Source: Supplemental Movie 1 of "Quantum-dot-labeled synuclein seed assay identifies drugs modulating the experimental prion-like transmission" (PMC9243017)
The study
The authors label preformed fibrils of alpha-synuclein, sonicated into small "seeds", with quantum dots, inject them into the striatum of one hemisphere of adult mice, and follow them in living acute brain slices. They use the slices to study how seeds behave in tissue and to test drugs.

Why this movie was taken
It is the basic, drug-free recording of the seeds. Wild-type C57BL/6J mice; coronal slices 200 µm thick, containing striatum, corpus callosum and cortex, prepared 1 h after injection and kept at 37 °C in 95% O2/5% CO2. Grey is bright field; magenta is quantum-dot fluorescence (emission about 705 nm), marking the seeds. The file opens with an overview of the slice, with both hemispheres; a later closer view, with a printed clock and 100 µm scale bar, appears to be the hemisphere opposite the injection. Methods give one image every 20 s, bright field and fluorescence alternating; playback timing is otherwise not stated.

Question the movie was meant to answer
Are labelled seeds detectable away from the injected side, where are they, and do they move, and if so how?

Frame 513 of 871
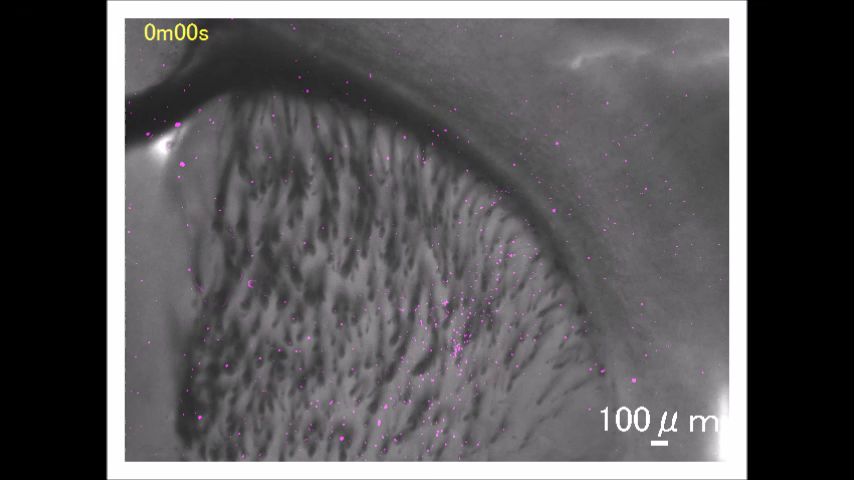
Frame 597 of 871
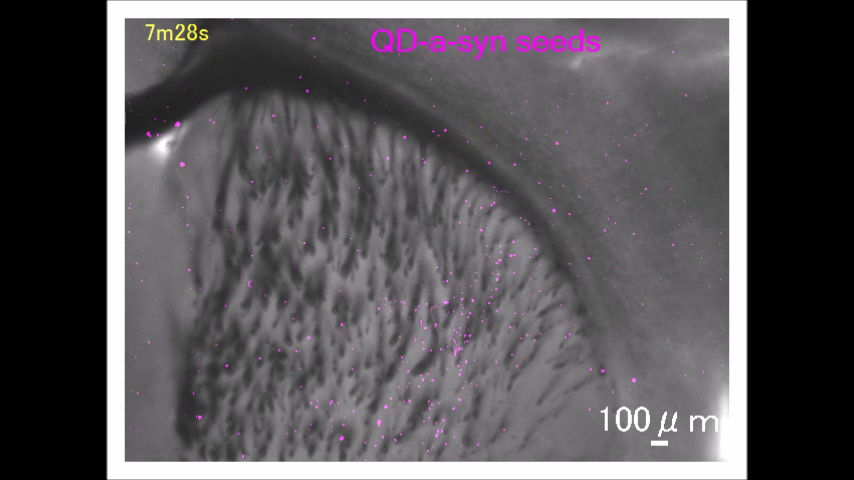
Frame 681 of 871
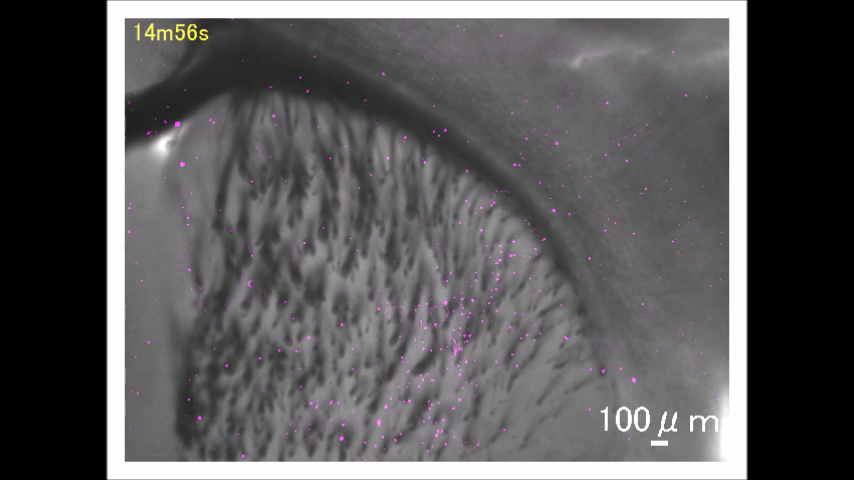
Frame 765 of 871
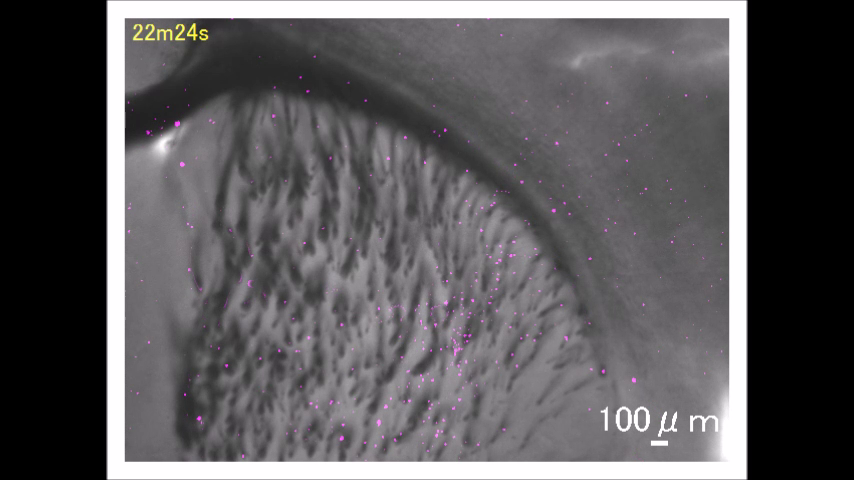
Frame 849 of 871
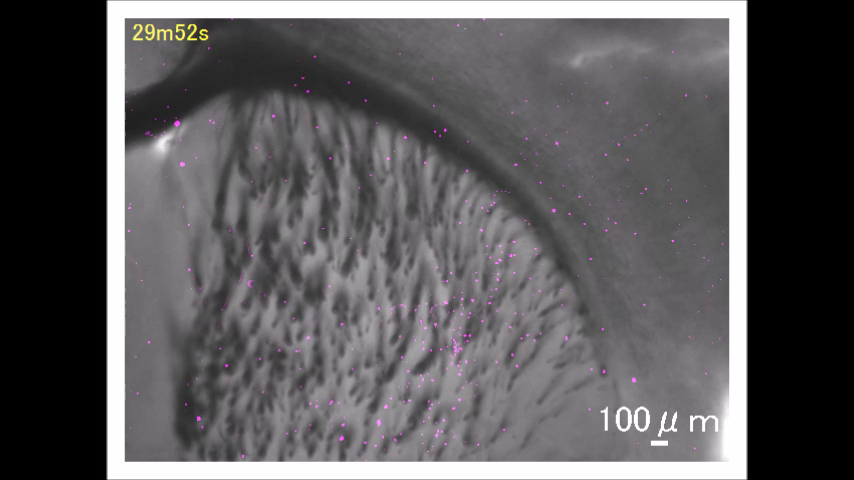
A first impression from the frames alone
A minority of alpha-synuclein seeds make millimetre-long directed runs far from the injection, beginning within hours of it. Seen: individual puncta follow the curve of the callosum while neighbours stay fixed. One covers about 2.5 mm in 31m44s; another covers about 2.2 mm by 14m56s. Known: particles this large diffuse far too slowly, and fibrils move in axons of cultured neurons. Inference: seeds entered a fast long-range route, most simply axonal cargo transport, long before any templated aggregation could be expected. Spread between hemispheres may therefore begin as rapid delivery of the original seeds rather than step-by-step conversion from cell to cell. Flow along the tract is not excluded.

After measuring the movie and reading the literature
Injected protein seeds travel millimetres along the callosum
In a living mouse brain slice, three injected alpha-synuclein seeds travel 1.6 to 2.7 mm along the fibre bundle joining the hemispheres while over 300 stay still; the movement is real, but the authors already track and plot it and attribute it to axonal transport, which this movie alone cannot prove.

What this movie cannot settle comes first: no axon is visible, no inert bead was filmed, and one seed moved faster than fibrils are reported to move in cultured axons. The cause is therefore inferred.

What is seen is solid. The slice does not drift and 326 puncta stay put. Strict linking finds 13 directed tracks, against none in five frame-shuffled controls, and all 13 end farther from the midline. Three exceed 1.5 mm. Run A covers 2.7 mm in the whole recording, run B about 1.9 mm by 14m56s (the first reader said 2.2), and run C 1.6 mm. Two of these are plain as dotted lines in a kymograph. Run B includes eight consecutive steps at 4.2 to 6.9 µm/s.

Speeds are highest mid-tract and lowest at the borders, though the fastest lane was picked from the same data. A few slow seeds descend the ventricle wall. Outward runs recur in movie 2 and in movie 4's riluzole clip; movie 4 before drug is too dense to count. Movie 3 is sparse, with 11 of 15 tracks outward before the dynein inhibitor and none of 8 after, and the latter clip does not beat its shuffled control.

The best explanation is microtubule-based transport in callosal axons, about 0.55. Typical speeds near 1 µm/s in runs A and C match retrograde fibril transport in human neurons (1.1 µm/s). Seeds do not speed up together. The authors report that colchicine slows movement and that a dynein inhibitor affects only the outward direction. Flow along the tract is the main rival: one-way direction, fast centre, the burst and the wall tracks fit it, and particles crossing the same place had correlated speeds in movies 1 and 4 but not in movie 2. Fixed labelled microtubules, which barely moved, are the nearest inert control.

The central claim is not new. Figure 2b plots these same tracks, the text attributes them to fast axonal transport, and the Discussion and Figure 6 propose dissemination first and conversion later. The same group had inferred crossing within 24 hours from callosotomy. What I did not find stated is how long and how fast single runs are, and how one-sided this movie is; the published mean is 0.28 µm/s. These are details from one slice and a reason to test flow with beads.

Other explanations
1. Fluid flow in or along the tract or slice surface: about 0.27. For: one-way movement, fast centre lane, burst to 6.9 µm/s, ventricle-wall tracks, and a speed correlation of 0.42 between particles crossing the same place more than 10 images apart in movie 1 (only 7 track pairs); 0.28 and 0.48 in movie 4. Against: no such correlation in movie 2 (-0.08, 37 pairs), no synchronous changes, many stationary puncta, and the direction-selective effect of Chil D. No inert bead was imaged; fixed microtubules are the nearest control.

2. Mixture of transport and flow: about 0.09. Would explain ordinary speeds in A and C and the burst in B.

3. Seeds carried by moving cells: about 0.06. Possible for slow wall and border tracks; runs above 1 µm/s are too fast (established knowledge).

4. Diffusion: below 0.01. Even D of 4 µm²/s gives about 0.1 mm in 32 min, without lasting direction (inference).

5. Drift, splice or linking error as the whole cause: below 0.02.

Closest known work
PMC9243017 (source, opened): nearest. Same movie, tracks and interpretation. Left as new: only single-run length, the peak speed of one seed, and one-sidedness.

PMC6145187 (opened, passages; same group, 2018): callosotomy before, but not 24 h after, injection reduces contralateral spread, so seeds cross within 24 h. Same claim of dissemination before aggregation; no live imaging.

PMC12009960 (opened, passages): 9 fibril puncta in axons of human neurons, all retrograde, 1.11 ± 0.13 µm/s; cites 1.3 ± 0.8 µm/s. Same direction and typical speed as runs A and C; culture, short channels, no burst near 6 µm/s in the passages read.

PMC4789229 (opened, passages): bulk transport of fibrils both ways in cultured mouse cortical axons.

PMC11544082 (opened; no speed values obtained). PMC7116510 (abstract only): in vivo axonal transport in nerve. PMC7414710 (abstract only): drainage of soluble amyloid-beta from callosal white matter, a lead for the flow rival.

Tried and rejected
- Drift, focus or splice as the source of motion: rejected.
- Chance linking: rejected for movie 1 (39 versus 3-7; 13 versus 0). With a lower intensity cut it is 16 versus 1-4. Not rejected for movie 4 before drug or the movie 3 drug clip.
- My first estimate of run B (1.6 mm by 14m56s, 5.6 µm/s across a gap) was too low: the narrow linker lost the burst. Image-by-image detections and a wide gate repaired it.
- Common flow pulsation: no synchronous component in movies 1, 2 or 4.
- Position-locked speed: mixed and not decisive.
- First immobile count (1466) and its jitter failed, because flat background peaks were counted; replaced by 326 components.
- Reversal fractions are biased low, because tracks were selected for net displacement.

